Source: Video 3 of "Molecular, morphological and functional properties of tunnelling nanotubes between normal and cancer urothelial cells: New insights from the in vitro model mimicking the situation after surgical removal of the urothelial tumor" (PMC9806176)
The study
The authors characterise tunnelling nanotubes (TNTs), thin membranous tubes that connect cells and hang free of the substrate, in cultures of normal porcine urothelial (NPU) cells and human invasive bladder cancer T24 cells, alone and in coculture. They examine TNT dimensions, membrane lipids, mechanics, cytoskeleton, motor proteins and organelle content.

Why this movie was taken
It is the live-cell part of the organelle work. It shows untreated NPU cells only (no T24 cells), grown on a glass-bottomed dish, incubated with MitoTracker (100 nM, 15 min) to label mitochondria, washed, and kept at 37 °C with 5% CO2 and humidity on a confocal microscope (LSM900, 20×/0.8 objective). Single panel: the MitoTracker signal (called red in the legend, orange in the frames) over a grey background that appears to be a transmitted-light image. The long thin line crossing the field is the TNT. One image per minute for 1 h, 61 frames; the clock is printed at top left. No scale bar is visible in the frames seen.

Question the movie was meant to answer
How do the labelled mitochondria inside a TNT of living NPU cells behave over one hour?

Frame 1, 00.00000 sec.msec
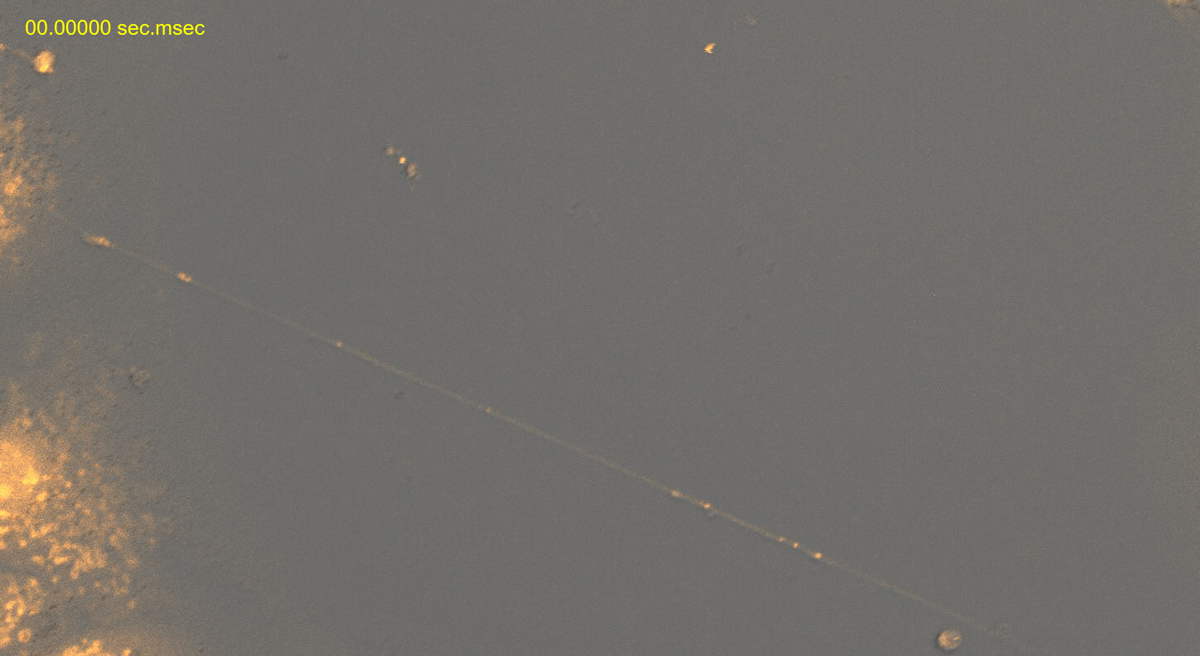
Normal urothelial cells at the edge of a cell-free gap extend a tunnelling nanotube, a membrane tube that hangs free of the dish and runs far across the gap in a nearly straight line, as expected if it is under tension. In other cells, such tubes contain actin and sometimes microtubules, along which myosin, kinesin or dynein can haul organelles. A mitochondrion that travelled the whole length could supply respiratory capacity to a partner cell.

MitoTracker generally accumulates in mitochondria with a membrane potential, and it crowds the cell bodies here with granules and short rods. Inside the tube the mitochondria are sparse: two larger elongated bodies lie near the cell-side end, a few small ones sit along the middle, and a loose group of about five occupies the distal part. The larger bodies may be clustered mitochondria, perhaps in locally widened tube. The faint signal between them is probably dye in membrane or cytoplasm, since such dyes can also partly stain other membranes [PMC10917768].

The faint tube staining continues past a stained rounded body and drops off beside a small, pale ring-like body, which could be a swelling, a junction with a thinner thread or a stuck particle. No recipient cell lies there, so a continuous connection is not established. One frame cannot separate moving from parked mitochondria. The coming hour tests whether they travel, in which direction, and whether they move independently or with the tube.

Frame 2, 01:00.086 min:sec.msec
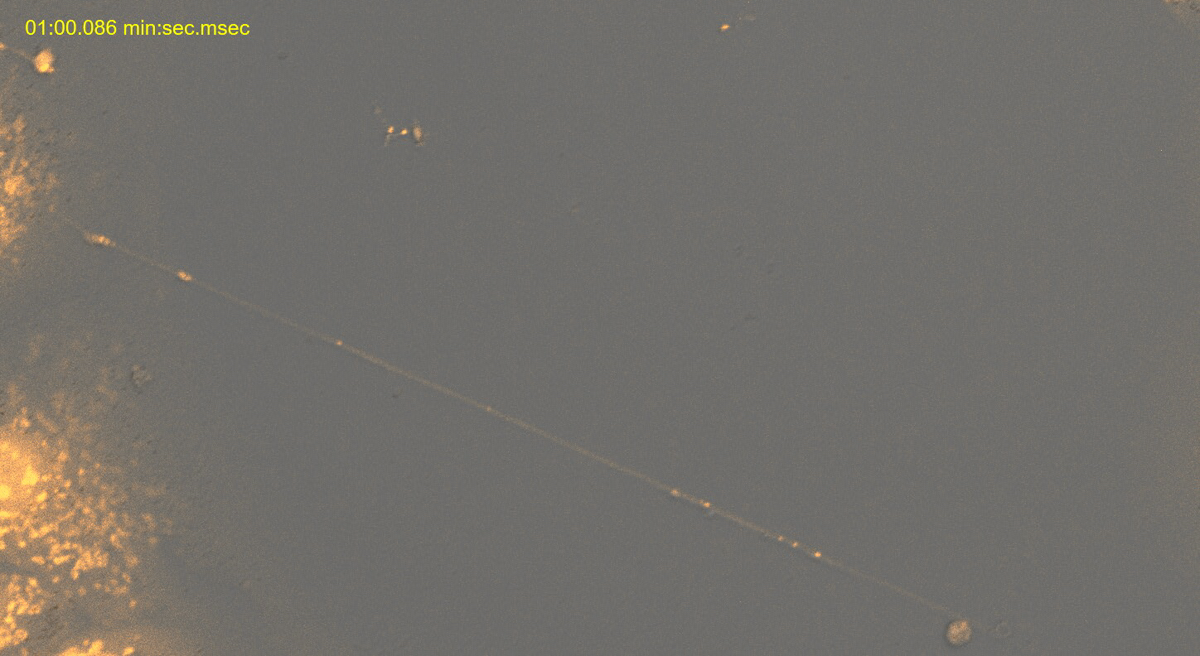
The tunnelling nanotube holds its mitochondria in place over this first minute. The two larger bodies near the cells, the sparse middle ones and the distal group all keep their order and spacing, with no clear shift beyond a slight common offset. In axons, motors on microtubules can carry mitochondria at 0.3 to 1 µm per second, and a run that fast should have shown. In nanotubes between heart cells, however, the mean speed is only about 17.5 nm per second, roughly 1 µm in a minute [PMC5833423], so one minute cannot tell paused mitochondria, tethered or wedged in the narrow tube, from slowly moving ones. A short out-and-back trip between frames would also be missed.

Loose stained fragments in the gap drift and rearrange, yet the tube stays straight, which fits a structure under tension. The rounded body near its distal end moves up against the tube in projection without visibly dragging it or its mitochondria, so it is unlikely to be a firm anchor. In the cell bodies, the mitochondrial pattern changes subtly, but a small focus change could explain this.

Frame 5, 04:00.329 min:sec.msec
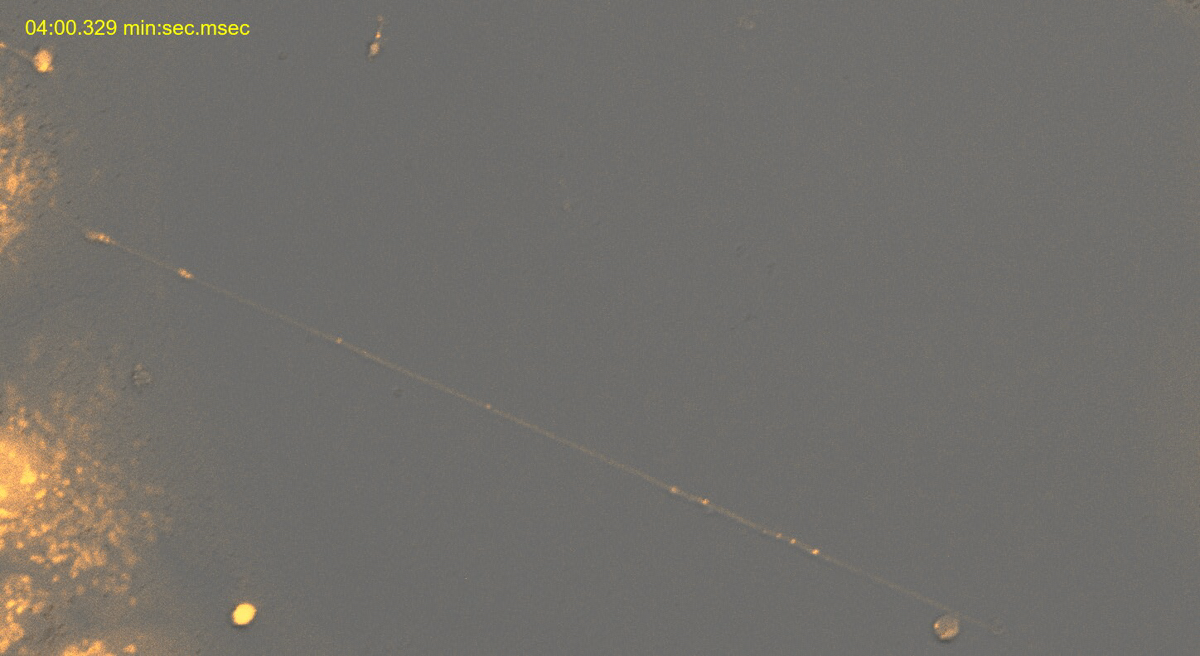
The tunnelling nanotube still holds its large cell-side bodies and its middle mitochondria in place, but the distal group begins to edge toward the cells. Order is kept throughout, while the distal mitochondria come inward by about a quarter of a percent of the visible length. That is small enough to need confirmation, but it already suggests that the tube's contents are not all equally anchored. A faint extra spot beside the first middle mitochondrion is too weak and brief to count as an arrival.

The tube, with its mitochondria, also shifts very slightly sideways. Specks on the dish stay put, whereas the upper cell's mitochondria shift in the same direction, so this is not stage drift. Movement of the cell that carries the tube's base is a likelier cause.

The rounded body slips a little toward the cells without bending the tube, whose stained part continues past it to the ring-like body. A strongly stained rounded body appears abruptly near the cells in the last minute, probably a drifting cell or fragment rather than material from the tube.

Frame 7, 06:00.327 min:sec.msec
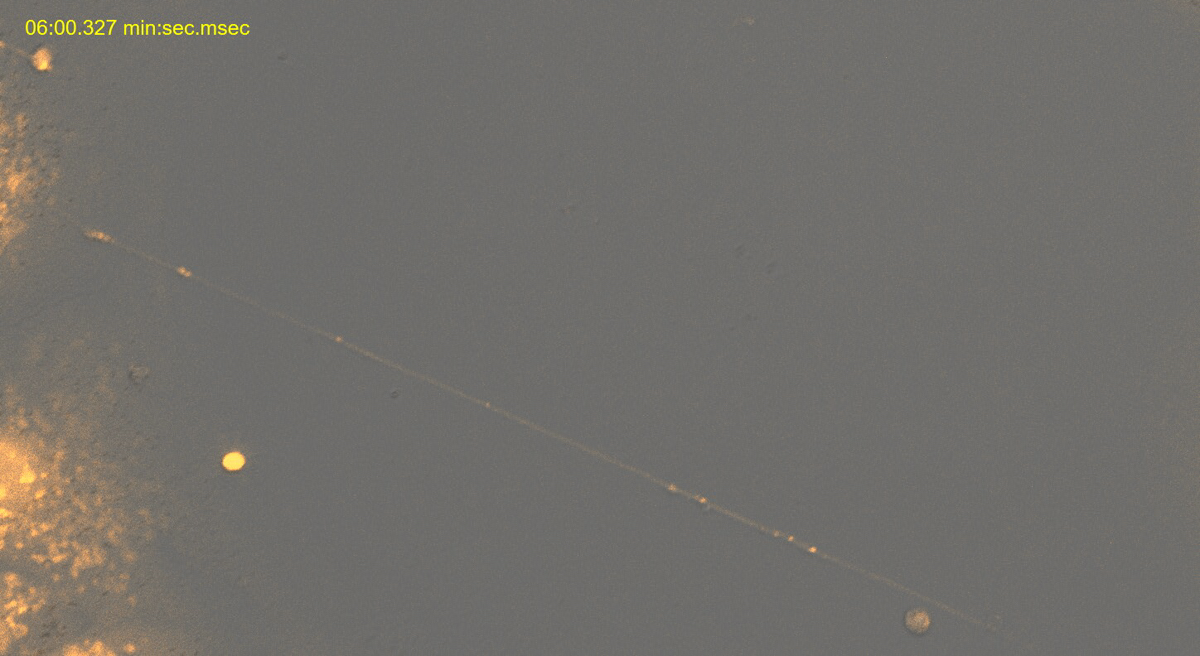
The tunnelling nanotube keeps its large cell-side bodies and its two middle mitochondria parked through minute six, while the distal group continues edging toward the cells. Since the start the outermost distal mitochondrion has come inward by about half a percent of the visible length, at a nearly steady pace, and the two innermost distal ones have drawn slightly together. A shared sideways offset also persists while specks on the dish stay still, so it is the tube that moves, not the stage. The faint extra spot beside the first middle mitochondrion is no longer distinct, so it gives no evidence of an arrival. The second large body now shows two lobes more clearly, which favours a pair of closely packed mitochondria over a single one, although focus could contribute.

The strongly stained rounded body travels steadily along the cell margin toward the tube, while the stained fragment elsewhere in the gap leaves the field. Both are probably loose material carried by the medium. The rounded body near the tube's distal end also moves away toward the cells, much faster than the distal mitochondria, while the tube stays straight. This makes it unlikely to be the tube's anchor, and the true attachment remains unseen.

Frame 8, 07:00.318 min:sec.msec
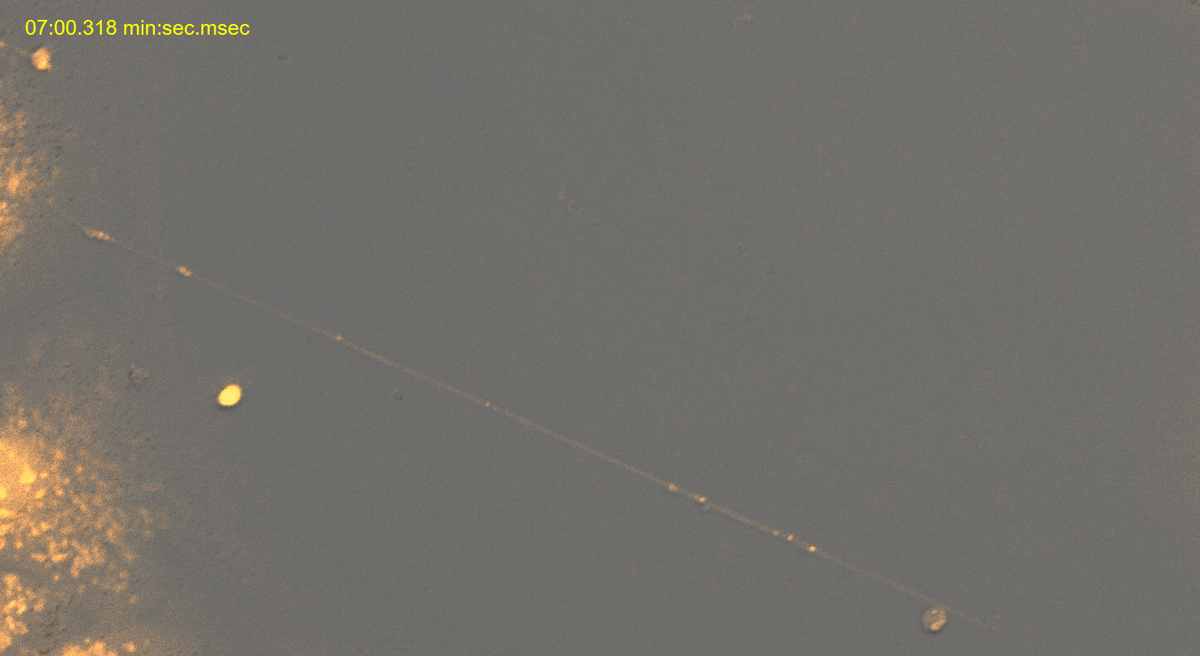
The tunnelling nanotube again shows no run, arrival or departure: the large bodies near the cells and the two middle mitochondria stay parked. The distal group's step in this single minute is too small to judge, but it continues the inward trend and brings the outermost member to a little over half a percent of the visible length from its starting place. Seven minutes without travel make tethering or confinement likely for the cell-side and middle mitochondria, whereas the distal ones are either sliding slowly or being carried by the tube. The two lobes of the second large body now blur together, so my case for a closely packed pair is weaker; focus or a slight turn could explain the change.

The strongly stained body keeps moving toward the tube and its long axis tilts, as expected if a detached cell or fragment is tumbling in the medium. The rounded body near the distal end reverses and moves outward, close against the tube in projection. This fits loose drift or a slack attachment, and the tube stays straight, showing no sign of being pulled. In the cell bodies, the mitochondrial network keeps its overall distribution.

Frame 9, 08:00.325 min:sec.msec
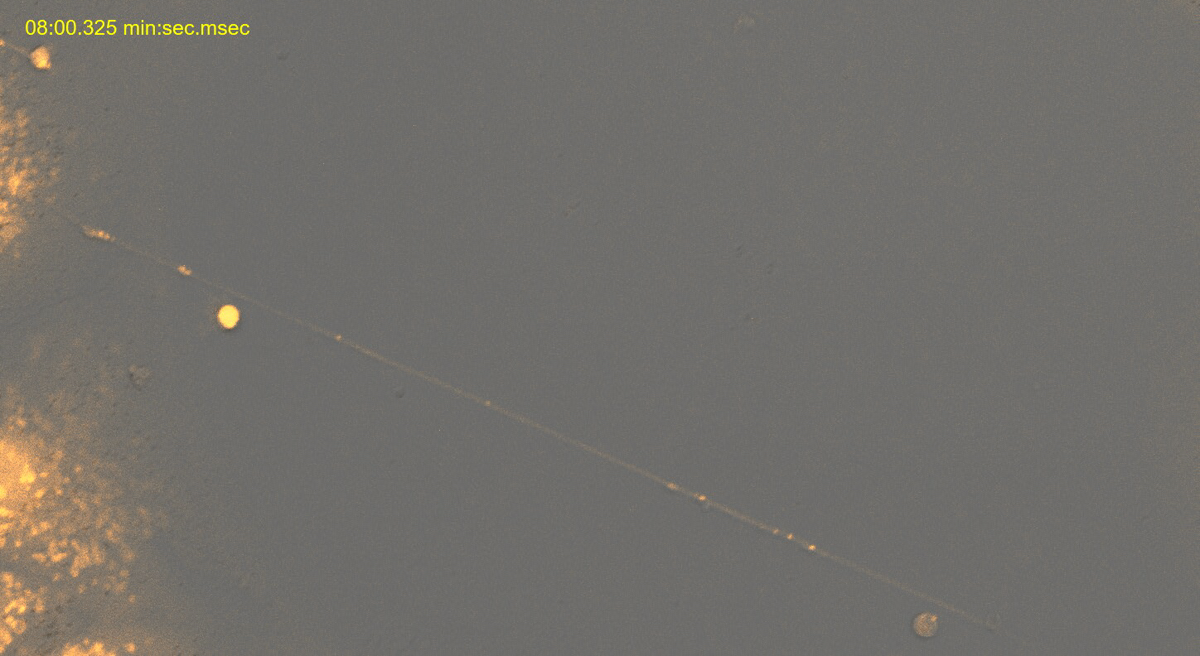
The tunnelling nanotube keeps its large cell-side bodies and middle mitochondria parked for an eighth minute, and any step of the distal group within this minute is barely resolvable. Set against the start, the distal group has crept inward by about half a percent of the visible length, and the gap between its two innermost members has narrowed by about a twentieth. The second large body again resolves into two lobes. Because this appearance comes and goes without the lobes separating, it probably reflects focus or slight rotation of a closely packed pair or a constricted mitochondrion, rather than fission.

The strongly stained body closes most of its remaining distance to the tube and now looks nearly round, consistent with a flattened or elongated cell or fragment turning as it drifts. The tube does not bend toward it, so there is no sign of contact, and the two may lie at different heights. The rounded body at the distal end moves off the tube again, leaving a faint line running past it. Its back-and-forth motion fits loose drift, while the tube stays straight between attachments that are still not clearly seen.

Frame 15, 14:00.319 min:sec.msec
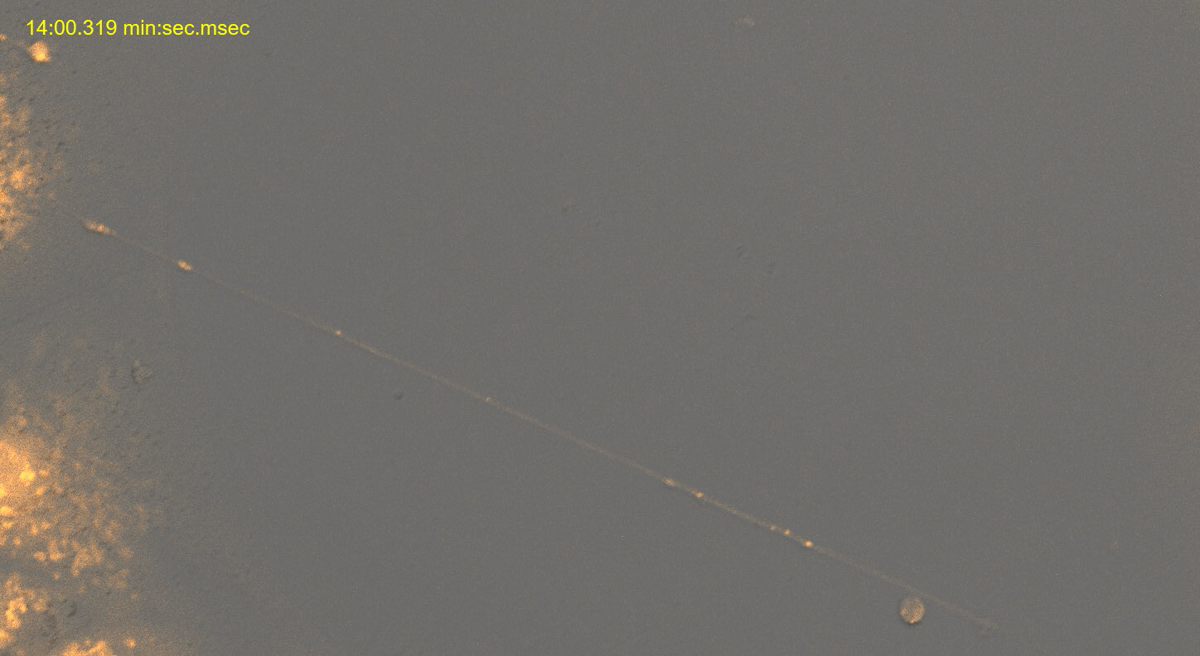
The tunnelling nanotube keeps its large cell-side bodies and middle mitochondria parked for six more minutes, while the distal group goes on creeping toward the cells, a little more slowly than before. Its outermost member comes inward by about a third of a percent of the visible length and the innermost by half as much, so the movement grows outward. The tube also shifts slightly sideways, most at its cell-side end, and carries the mitochondria along. The upper cell's mitochondria and the stained cell or fragment at its margin shift similarly, while the lower cells barely move, so displacement of the tube's attachment on the upper cell is a likely cause.

The strongly stained drifting body crosses the tube's line within the first minute, blurs, and leaves the field by minute 13. The tube neither bends nor loses mitochondria, so the body probably passed at another height, as expected if the tube hangs free.

The rounded body near the distal end instead approaches the tube over two minutes, then hovers beside it. Staying while the other is swept away makes a slack tether or weak adhesion likelier than the loose drift I favoured, though it still does not visibly pull the tube.

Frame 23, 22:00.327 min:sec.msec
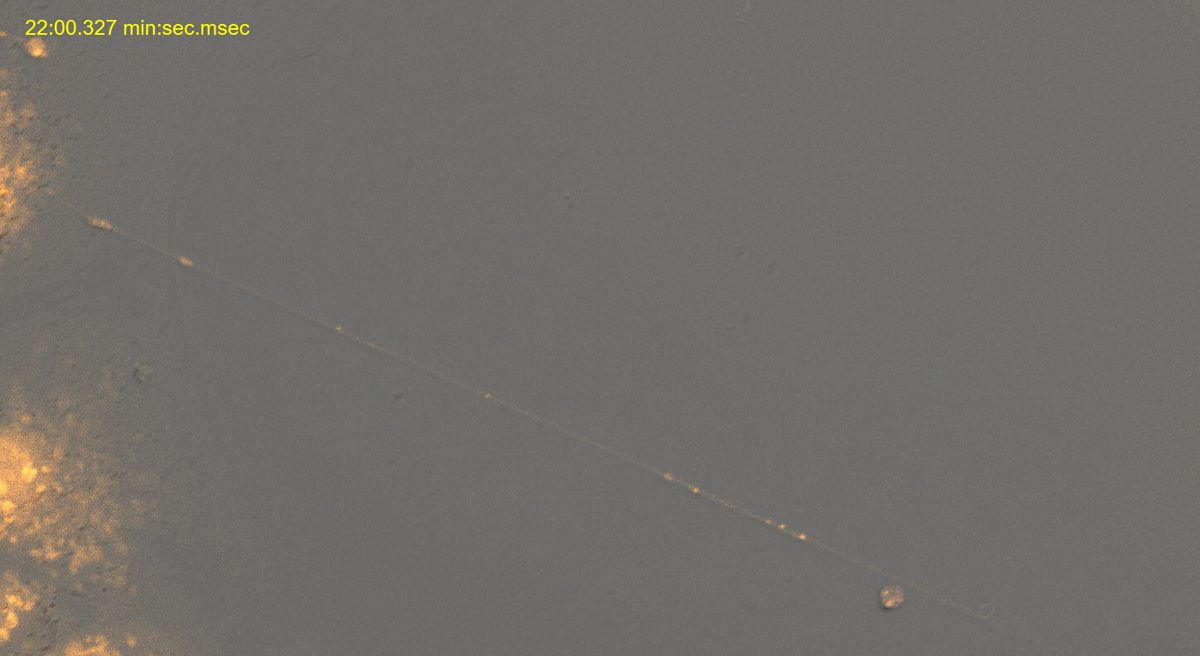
The tunnelling nanotube still shows no fast mitochondrial run over these eight minutes, but its distal part creeps somewhat faster toward the cells. The mitochondria keep their order, and those on the cell side and in the middle shift sideways together. The distal group moves inward by a graded amount, least at its innermost member and somewhat under one percent of the visible tube's length at its outermost. This graded displacement fits mild shortening of the distal tube, or a tilt out of the focal plane, better than motors hauling each mitochondrion separately.

A faint line runs from the first large body toward the upper cell, which makes that cell the likely attachment. At the distal end of the staining, the small ring-like body shows more crisply and has come inward with the tube. It could be a swelling at the tip, a junction with a thinner thread or a stuck particle. Because it and the end of the staining both move, a firm far anchor at this place is unlikely, although the tube stays straight.

The rounded body moves inward more than the tube does while wavering sideways, so the two are not rigidly coupled, though a slack tether remains possible.

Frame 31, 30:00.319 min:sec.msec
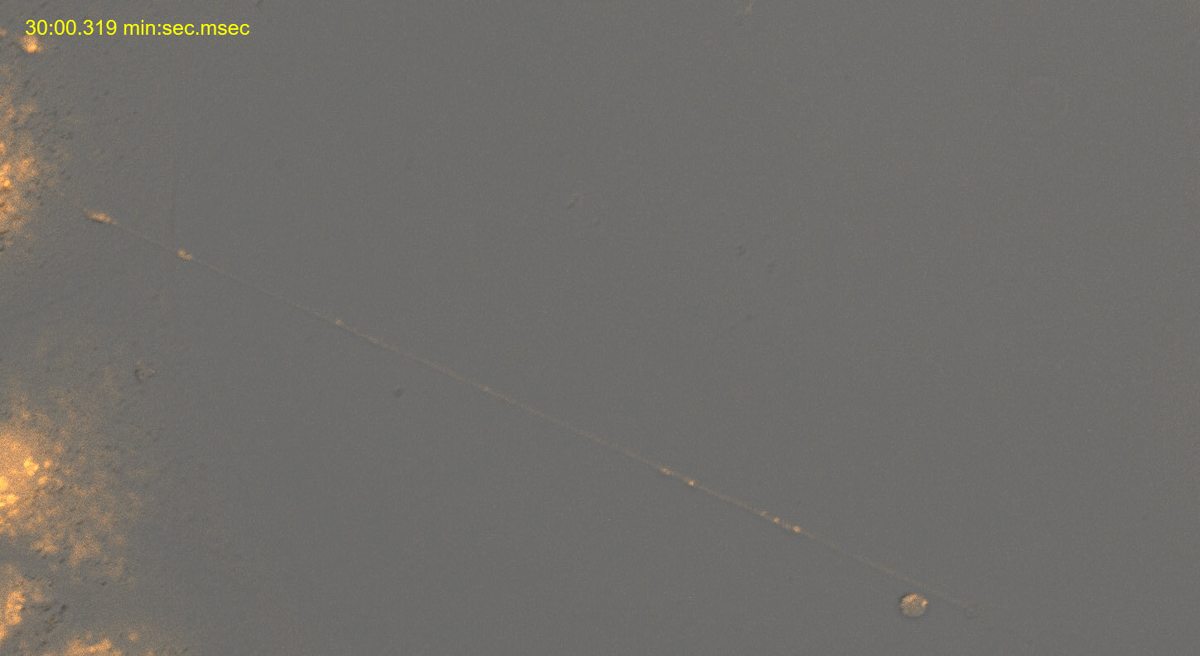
The tunnelling nanotube keeps its large cell-side bodies and middle mitochondria parked along its length for eight more minutes, while its distal group keeps creeping inward. The whole tube also shifts sideways by similar amounts along its length, and small debris on the dish stays put, so this is not stage drift; the mitochondria of both the upper and the lower cell shift the same way. Relative to the large bodies, the outer distal mitochondria come inward by about half a percent of the visible length, but the innermost one hardly moves, so the gap between the two innermost narrows by nearly a tenth. That uneven step is harder to explain by tilt alone and fits local shortening of the tube or slippage past a better-held neighbour.

The faint ring-like body at the tip also moves inward, but now lies slightly off the tube's line, so it is an uncertain marker of the tip. The rounded body keeps moving inward until about minute 28, then jumps back outward while the tube goes on creeping inward, which makes it an unlikely source of the pull.

The middle mitochondria and cell bodies look dimmer; focus or bleaching could explain this, so it does not show lost membrane potential.

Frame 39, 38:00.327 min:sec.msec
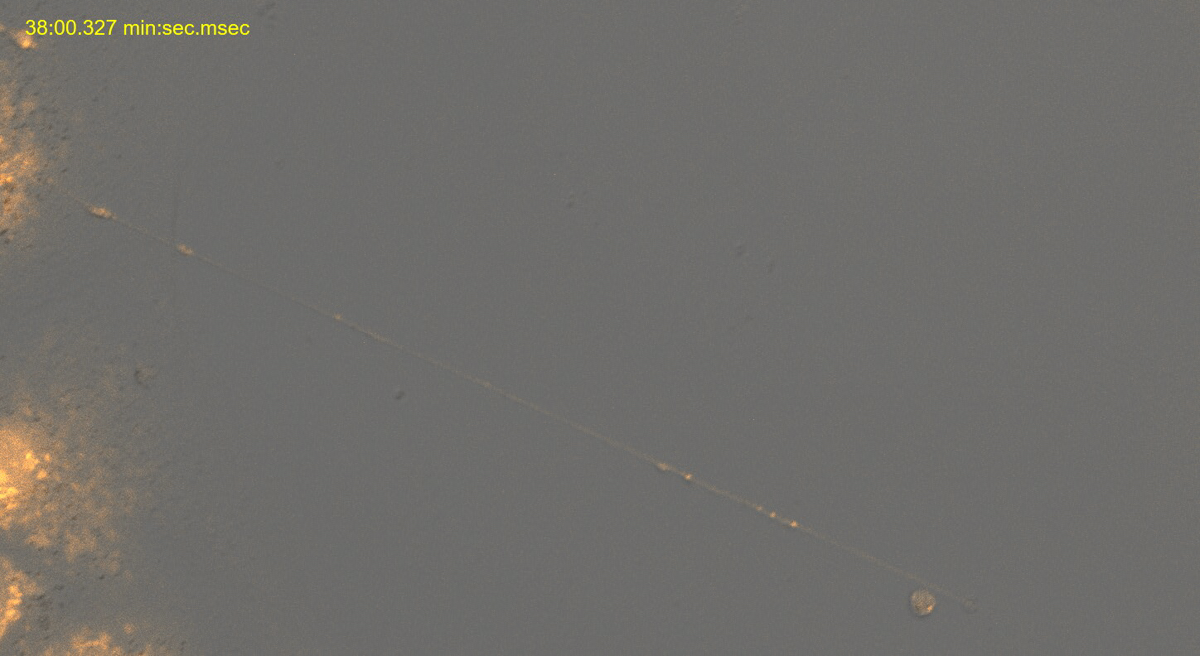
The tunnelling nanotube still carries no fast-moving mitochondria after 38 minutes: the large bodies near the cells and the faint middle ones stay parked, which strengthens the case for long-lived tethering or confinement there, though it cannot separate the two. The distal group keeps creeping inward by a few tenths of a percent of the visible length. This time its innermost member moves nearly as far as the rest, so the group advances almost as a unit and the loss of length falls mainly between it and the middle mitochondria. The creep of the outermost member has slowed, but it has not stopped.

The whole tube shifts sideways almost uniformly, from the first large body to the distal group, while the small debris on the dish barely moves. Bright mitochondria in the upper and lower cells shift in roughly the same direction, so slow movement of the cell margin probably contributes. Drift of the whole field is unlikely, because the settled debris does not share it. The ring-like body moves little, in step with the slower creep.

The rounded body again nears the tube, wavers and ends farther out, without bending it.

